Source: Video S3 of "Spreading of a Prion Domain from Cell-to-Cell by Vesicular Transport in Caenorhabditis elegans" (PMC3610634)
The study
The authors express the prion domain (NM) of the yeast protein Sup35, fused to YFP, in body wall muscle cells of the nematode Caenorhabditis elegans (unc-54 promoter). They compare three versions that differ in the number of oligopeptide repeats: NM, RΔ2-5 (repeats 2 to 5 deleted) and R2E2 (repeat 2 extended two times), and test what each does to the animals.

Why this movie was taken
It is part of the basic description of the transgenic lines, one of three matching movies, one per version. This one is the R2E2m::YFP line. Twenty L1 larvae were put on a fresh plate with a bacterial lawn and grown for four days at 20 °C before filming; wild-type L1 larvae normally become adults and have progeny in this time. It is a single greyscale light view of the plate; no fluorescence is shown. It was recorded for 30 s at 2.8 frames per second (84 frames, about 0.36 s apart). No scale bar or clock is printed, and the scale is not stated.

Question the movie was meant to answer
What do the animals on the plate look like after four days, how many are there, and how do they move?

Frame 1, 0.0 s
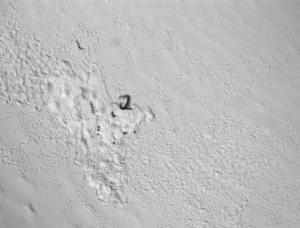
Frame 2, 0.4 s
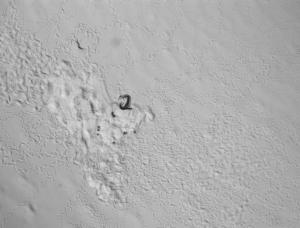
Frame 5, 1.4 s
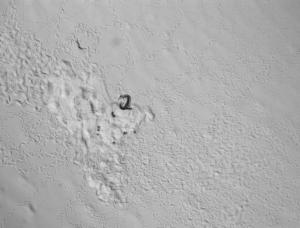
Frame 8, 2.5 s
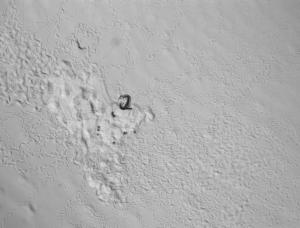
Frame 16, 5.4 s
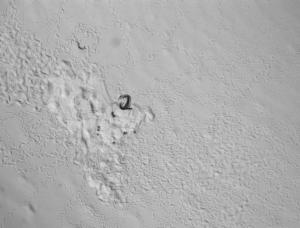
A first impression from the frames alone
The small animal lies in its own roughly round patch of churned lawn, possibly a record of long confinement. Seen: the lawn around the small animal is coarser than the smooth lawn beside it, in a roughly round zone only a few body lengths across. During the film the animal shuttles inside this zone and never leaves it. Known: in muscle-aggregate paralysis assays, animals that can move only the head leave a local zone of grazed bacteria around it. Inference: the zone could be the accumulated trace of many short out-and-back slides, so it would report hours of restricted movement that a 30 s film cannot. It would also argue against a brief quiescent bout as the only cause. The notes discuss disturbance only around the large worm. The zone grades into rough lawn nearby, so chance texture is possible.

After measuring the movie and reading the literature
Rough lawn patch beside a slow larva
One small, barely moving worm lies at the edge of a faint patch of disturbed bacteria, but the patch is not centred on it, similar patches lie where no small worm is seen, and video compression partly draws the outline, so it cannot show that the worm was confined there for hours.

The deciding tests cannot be run here: hours of time-lapse, and patches round many R2E2 and control larvae. This is one animal in one film, and the other two plate movies have lawns too rough to use, about four times the texture.

Worms crawling through bacteria leave furrows, so a lawn can record where animals have been. The first reader proposed that a small R2E2 animal lies in its own round patch, a record of long confinement.

The texture exists. Up and right of the animal is a compact patch about 28 px across, rms 7.0 against 1.8-3.6 in five of eight surrounding sectors. It is static, correlating 0.95-0.97 with the mean image. Its local contrast is at the 99.5th percentile of this field, but positions overlap and the patch was chosen by eye.

Several measurements go against the reading. The animal is 12 px from the centre of a 14 px disc, and discs centred on it show almost no contrast. To the lower left the patch opens into rough lawn. About five other places score as high without the small animal, although most lie in churned lawn. Whole-field texture is only at the 57th percentile. Compression works in 8x8 blocks and the patch's upper edge falls on a block boundary, so roundness is not secure.

'Shuttles' overstates the motion: one slide of 1.9 px, peaking at 17 s and returning to within 0.15 px. All body positions cover 7% of the patch, so this film does not show the patch being made. Two NM larvae crawl at about 1.6-1.9 px/s, so if magnification is equal a moving larva could cross such an area in well under a minute. The patch cannot separate long confinement from a short active visit followed by rest, and does not argue against a quiescent bout.

The source legend takes fewer tracks as a sign of fewer animals and calls R2E2 animals frequently paralysed. Figure 3D shows the same field, but a label covers part of the patch and resolution is too low. Elsewhere, head-only movement is a paralysis criterion in muscle-amyloid worms, and dwelling worms cover little ground. I found no paper using a lawn patch as a time record; the searches were limited.

Seen: a static rough patch, one slow animal at its rim. Inferred: ordinary worm-track disturbance, perhaps by this animal. Untested: maker, time and any muscle cause. Long confinement remains possible, about one in five.

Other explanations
1. Long local confinement, as proposed (about 20%). For: 1 of 1 animal touches the patch and moves about 13-16 times slower than the two NM larvae (equal magnification assumed); the paper calls R2E2 animals frequently paralysed. Against: rim position, 7% coverage in 30 s, similar texture elsewhere, no time record. The stronger claim, that the patch argues against a brief quiescent bout, is not supported: an active animal could make it and then stop.
2. Purely compression artefact (about 5%). For: block-aligned upper edge, dotted texture. Against: static in every frame tested, including frame 1 at a different exposure; some marks cross block edges (a dark row at y=23); a faint right-hand arc is visible in the published still.
3. Grazed halo of a head-only mover: no clearing was shown, and the head cannot be identified at this resolution. Counted within rival 1.

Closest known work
Nearest: PMC3610634 (source, opened): same movie, lawn tracks read as number of animals. What is left as new is only the idea that a local patch records one animal's past movement, and that is untested. PMC8632871 (opened at the assay): amyloid-beta worms that can move only the head are scored paralysed; similar restricted motion, no lawn trace in the passage read. PMC3592812 (opened): similar criterion, no lawn trace in passages read. PMC11117628 and PMC3017027 (opened): paralysis by prodding. PMC3610905 (opened): dwelling worms move slowly, reverse often and cover little distance; same local motion, different cause, no lawn texture. PMC8542683, PMC5489803, PMC11232431, PMC5824944: word search for halo/cleared, no match; PMC5052651: no relevant match. The cleared-halo criterion is recalled from memory; I did not find a passage stating it.

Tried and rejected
Ring model: best fits had small radius (6-8 px) and modest contrast; the null returned NaN for the patch, so no ring is claimed. First disc null was contaminated by the large worm; rerun with worm and dust spot masked. Whole-field texture percentile (57th) went against the finding but much of the field is rough, so local isolation was used as well. Fig. 3D as a codec-free check failed through resolution and label overlap. Grain of 3.8 px against 4.7-5.6 px elsewhere and skeleton length of 16-23 px are not trusted: compression and threshold dependence. Zones round slow animals in S1 and S2: uniformly rough lawns.

